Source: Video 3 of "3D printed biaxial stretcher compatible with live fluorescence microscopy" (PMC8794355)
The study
The authors build a low-cost, 3D printed motorised device that pulls a sample symmetrically along two perpendicular axes on a microscope stage, and test it on a silicone film and on living bladder tissue.

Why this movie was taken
It is the live-tissue test of the device. Isolated rat urinary bladder was infected with a virus expressing GFP-Claudin-8 (shown in grey), used to label the membrane junctions of umbrella cells, which make up the apical surface layer of the bladder. The tissue was treated with nifedipine to inhibit muscle contractions, held by needle rakes in Krebs buffer at 37 °C and put under initial tension. Z-stacks were taken on an upright resonant confocal microscope (16X objective) at each stretching interval and shown as maximum intensity projections. Single panel; the label at top left gives the displacement in mm (first frame 0 mm, last frame -1 mm; the paper does not explain the negative value). Steps were 1 or 0.5 mm, in both X and Y. There are only about 8 distinct images; elapsed time is not given. Scale bar 50 µm.

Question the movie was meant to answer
Can the same cells be followed during biaxial stretching, and does their size or shape change with the displacement?

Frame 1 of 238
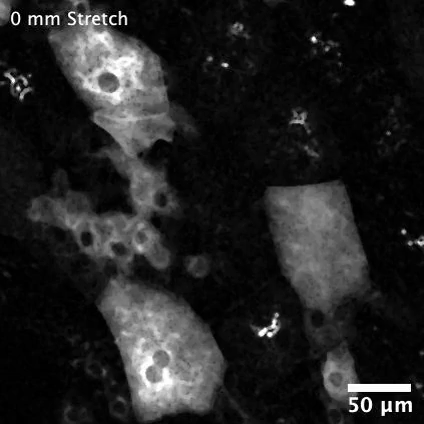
The urothelium, the bladder's lining, is at its starting length here, already under the initial tension. It stacks small basal and intermediate cells beneath very large umbrella cells, whose tight junctions seal urine from the tissue. In other work, umbrella cells meet filling by unfolding and flattening, by fusing vesicles with the apical membrane, and by lengthening their junctional ring while keeping the seal. With nifedipine blocking muscle contraction, the experiment asks how individual cells deform when the wall is pulled along two axes.

GFP-Claudin-8 marks only scattered infected cells, so the dark areas are probably unlabelled epithelium rather than gaps. Three large cells, roughly 100 µm long with straight-sided, polygonal outlines, fit umbrella cells; one has two nuclei, common in this layer in rat. Clusters of cells about 20–25 µm across, each around a dark nucleus, are probably intermediate or basal cells, since the projection merges depths.

GFP-Claudin-8 fills the cell bodies and concentrates around the nuclei, probably overexpressed protein in the ER and Golgi, so edges report cell shape better than junction structure. A bright line crossing the upper cell's lower end could be a junction or a membrane fold. The large cells are elongated along similar directions, perhaps from the pre-tension, but one frame cannot show that.

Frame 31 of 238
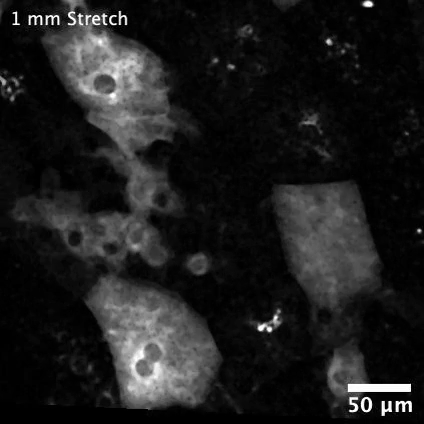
The first 1 mm step stretches this patch of urothelium mainly in one direction, although the device pulls along two axes. Landmarks on opposite sides of the patch move roughly 8% farther apart across the large cells' short axis, while spacing along their long axis stays the same or shrinks a few percent. The cells follow the tissue: the straight-sided cell and the binucleate cell each widen by roughly 7–11% without lengthening, so they become less elongated and any area gain is modest. The small-cell cluster widens similarly.

Every labelled cell keeps its neighbours, which suggests the layers deform together rather than cells rearranging. The uneven strain probably reflects local wall folds, fibre orientation or rake grip, with sideways narrowing cancelling the second pull. The nuclei change little, so the cytoplasm and cell edges probably take most of the deformation.

The upper cell's bright line becomes fainter among other creases, which slightly favours a membrane fold. Dimmer perinuclear GFP-Claudin-8 could be thinning, bleaching or focus, so it does not show protein redistribution.

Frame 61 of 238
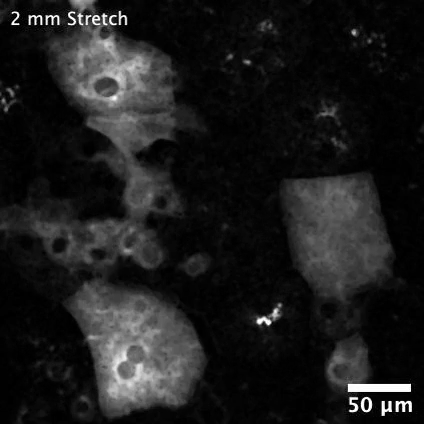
The second step stretches the urothelium along the same direction as the first. Landmarks on opposite sides of the patch move about 9% farther apart across the large cells' short axis, while long-axis spacing barely changes. One-sided strain therefore persists here, even with a two-axis pull.

The cells share it unequally. The straight-sided cell widens by roughly 10% and keeps its length within a few percent, so its projected area grows by perhaps 4–7%; the binucleate cell widens only about 3–5% while the unlabelled epithelium beside it stretches more. Stiffness, attachment to deeper layers or unfolding could explain this. The lone small round cell becomes oval along the stretch, so smaller cells deform too. The upper cell's nucleus also lengthens about 10% along the stretch and becomes oval, while the binucleate cell's paired nuclei stay round, so strain reaches the nucleus in some cells but not others.

Labelled neighbours stay together, with no visible tear. The crease in the upper cell sharpens into a straight dark band running along the stretch, which fits a fold, although a cell boundary remains possible. Faint extra nuclei beneath the large cells suggest underlying cells showing through, from thinning or a focus shift.

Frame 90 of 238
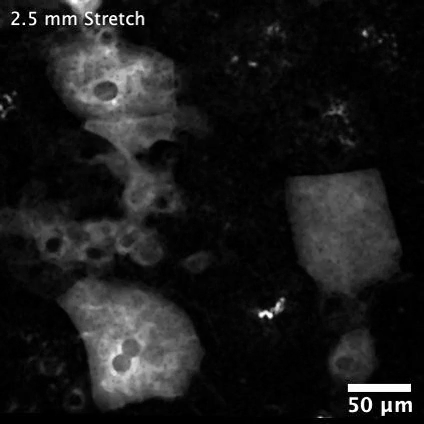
The half-millimetre step stretches this patch about half as much as the previous full step. Landmarks move roughly 5% farther apart across the large cells' short axis, so the tissue still yields about in proportion to displacement. It now also narrows: long-axis spacing falls about 3%, leaving only a small gain in area. Sideways contraction under a dominant pull probably explains this, though tissue tilt or unequal rake grip could contribute.

The large cells differ in how closely they follow the patch. The straight-sided cell widens about 5% with little change in length, matching the tissue; the binucleate cell widens about 3% at most and shortens about as much, changing shape more than area. Its paired nuclei stay round and in contact, and the upper cell's oval nucleus lengthens no further. The lone small cell stays oval but is no longer than before; its dimming, shared by the small cell below the straight-sided one, probably reflects a focus shift.

The upper cell's crease persists, as expected if sideways narrowing keeps a fold closed. One faint extra nucleus is lost from view, which favours a focus shift over thinning for those profiles.

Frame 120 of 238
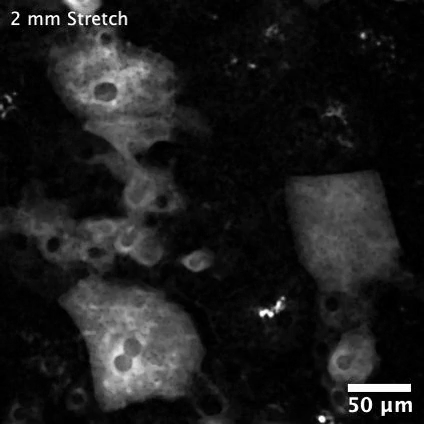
The urothelium hardly recoils as the device makes its first return step, from 2.5 to 2 mm. Landmarks across the patch stay within about 1% of their previous spacing, although the last outward half-millimetre stretched it about 5%. This lag fits hysteresis: the wall's collagen and muscle probably lengthened viscoelastically under load, so the first release mostly lowers tension. Slack at the rakes or play in the device could do the same.

The straight-sided and binucleate cells keep their stretched widths to within a few percent, and the lone small cell, now clearer, is still oval along the stretch. The upper cell's nucleus also remains oval. Every labelled cell can still be followed beside the same neighbours.

The dark band across the upper cell stays single and in the same place, so it does not yet tell a fold from a cell boundary. The nucleus just below the straight-sided cell, almost lost at the previous step, is distinct again, and a small cell beside the binucleate one shows a clear outline. The stack has probably regained this depth as the tissue shifted. Several cells brighten, so bleaching alone cannot explain the earlier dimming.

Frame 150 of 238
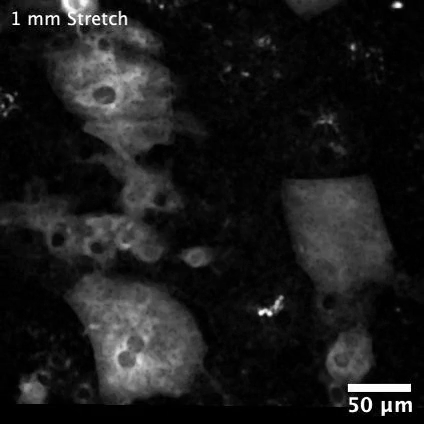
The urothelium now begins to recoil, but far less than it stretched. Landmarks move about 3% closer across the large cells' short axis, whereas the outward step over the same millimetre separated them about 9%. Most of the extension therefore remains, strengthening the case for hysteresis, whether from viscoelastic wall or slack at the rakes.

Spacing along the long axis also falls about 3–4%. Sideways contraction alone should reverse on release, so tension has probably dropped along both axes, although tilt could contribute.

Cells again share the strain unequally. The straight-sided cell narrows roughly 5–6% at nearly constant length, while the binucleate cell's width changes little; its lower end meets the image edge, so its length is unreliable. In the small-cell cluster, nuclei move slightly closer and one becomes rounder, but the lone small cell and the upper cell's nucleus stay oval.

A labelled lobe appears beyond the upper cell's far end, separated from it by a dark band. The slackening surface may be folding or bending back into the stack, though the lobe could be another cell. Faint streaks on the cell's flank are too weak to show membrane folding. Labelled neighbours remain together, with no visible tear.

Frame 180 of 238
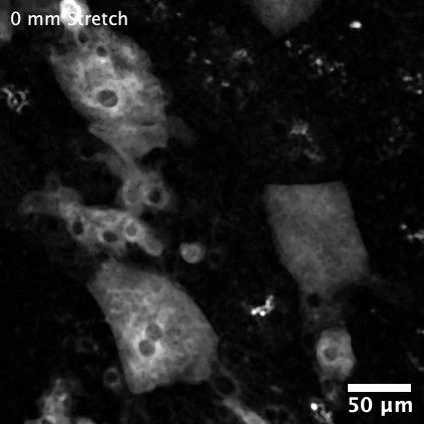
The urothelium now recoils strongly. Landmarks move roughly 13% closer across the large cells' short axis, more than the roughly 8% gained over the same outward millimetre. The delayed release supports hysteresis, and the abruptness fits elastic recoil after rake slack is taken up, though an unknown rest time could also have allowed slow viscoelastic recovery. Compared directly with the starting state, this axis is back to within about 2%. Long-axis spacing falls another 6–7% and is now about 15% below the start, so the patch covers roughly 13% less area at the same 0 mm. Recovery is therefore not a simple reversal; lost pre-tension, folding or tilt could explain the deficit.

The cells follow. The straight-sided cell narrows about 12% and the binucleate cell about 10%, both with only a few percent change in length, so long-axis shortening is mostly taken up elsewhere. The lone small cell rounds up, and nuclei in the small-cell cluster draw about 20% closer, showing that these shape changes are largely reversible. The upper cell's nucleus also shortens along the former stretch by about 10%.

The paired nuclei stay roughly round, and labelled neighbours remain together. The upper cell's lower dark band persists after most of the stretch is released, so a cell boundary there remains possible.

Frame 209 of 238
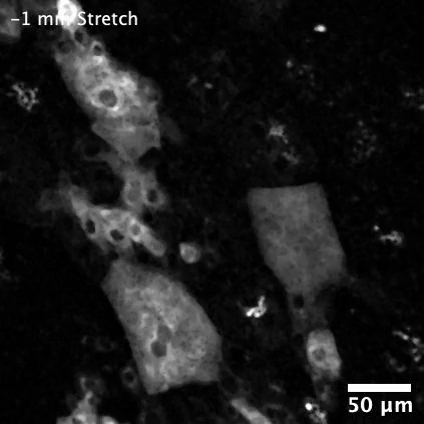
The urothelium narrows past its starting width as the device moves to -1 mm, so the negative label probably means moving inward beyond the start and releasing some initial tension. Landmarks come roughly 12% closer across the large cells' short axis, leaving this patch about 10% narrower than at first, while long-axis spacing hardly changes in this step. Recoil is again one-sided.

The straight-sided cell narrows about 6% and the binucleate cell about 9%, both at nearly constant length. The straight-sided cell ends close to its first width and the binucleate cell about 10% narrower, and both cover roughly 15–20% less projected area than at the start. Nuclei in the small-cell cluster draw about 17% closer, and some become slimmer.

In the binucleate cell, the nuclei now look less round and the perinuclear GFP-Claudin-8 becomes ridged. Slackening may be crumpling the cell or pressing it against cells beneath, though depth changes could contribute. A large cell at the field's edge disappears although nearby landmarks stay, suggesting that slack tissue curved out of the stack. The other labelled cells keep their neighbours.

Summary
The urothelium lets the bladder lining change area while umbrella-cell junctions hold the seal. With nifedipine blocking contraction, its cells deformed mainly passively. Elapsed time is unknown, so frames and displacement mark the sequence.

From 0 to 2.5 mm (frames 1 to 90), the patch extended roughly 25% across the large cells' short axis and narrowed about 4% along the other. Cells widened beside the same neighbours without visible tears. The first return step (frame 120, 2 mm) brought almost no recoil, and at 1 mm (frame 150) cells were still wider than at 1 mm outward. Strong recoil followed by frame 180 (0 mm), where the short axis returned to within about 2% of its start. This lag fits viscoelastic tissue, though rake slack could mimic it.

At -1 mm (frame 209), direct comparison with frame 1 shows landmarks about 10% closer across the stretch and nearly 15% closer along the other axis. Small single-step length losses accumulated, so both measured umbrella cells ended about 10–13% shorter.

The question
The movie clearly shows that the same cells can be followed: the straight-sided and binucleate cells are recognisable in every state, although a large cell at the field's edge comes and goes.

Shape clearly changes. The straight-sided cell widens about 20% by frame 61 and is close to its first width by frame 209; the binucleate cell widens less and ends about 10% narrower. Size is answered only partly: the straight-sided cell's projected area rises perhaps 10–15% by frame 90 and the binucleate cell's about 5%, then both end roughly 15–20% below the start, but projections hide folding, tilt and thickness. Displacement alone does not set shape, since frames 31 and 150 share 1 mm but differ. This patch never stretched equally along both axes, and few cells were labelled.

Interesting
1. Cells in one patch strain unequally. By frame 120 the tissue is about 23% longer along the stretch and cluster nuclei are about 30% farther apart. The straight-sided cell is about 20–25% wider, but the binucleate cell only about 14%. Stiffness or attachment may differ between umbrella cells, or layers may slide. I am moderately sure the binucleate cell lags, but less sure that small cells outstrain umbrella cells as a class. Depth-resolved tracking with uroplakin and keratin 5 markers would test it.

2. Nuclei respond differently. The upper cell's nucleus lengthens about 15% along the stretch from frame 1 to 90 and shortens again on release, while the paired nuclei stay round until slackening. Coupling to the cytoskeleton may differ between cells. Confidence is moderate for the difference, low for the cause; 3D nuclear imaging with keratin or actin disruption would help.

3. The return does not retrace the outward path. At 0 mm for the second time (frame 180), the patch has regained its short-axis length but is about 15% shorter along the other axis, so it covers about 13% less area. Lost pre-tension, rake slippage or tilt could each explain this. Confidence is high for the projected change and low for the cause. Repeated cycles with timed holds, force readings and surface-height maps would separate them.

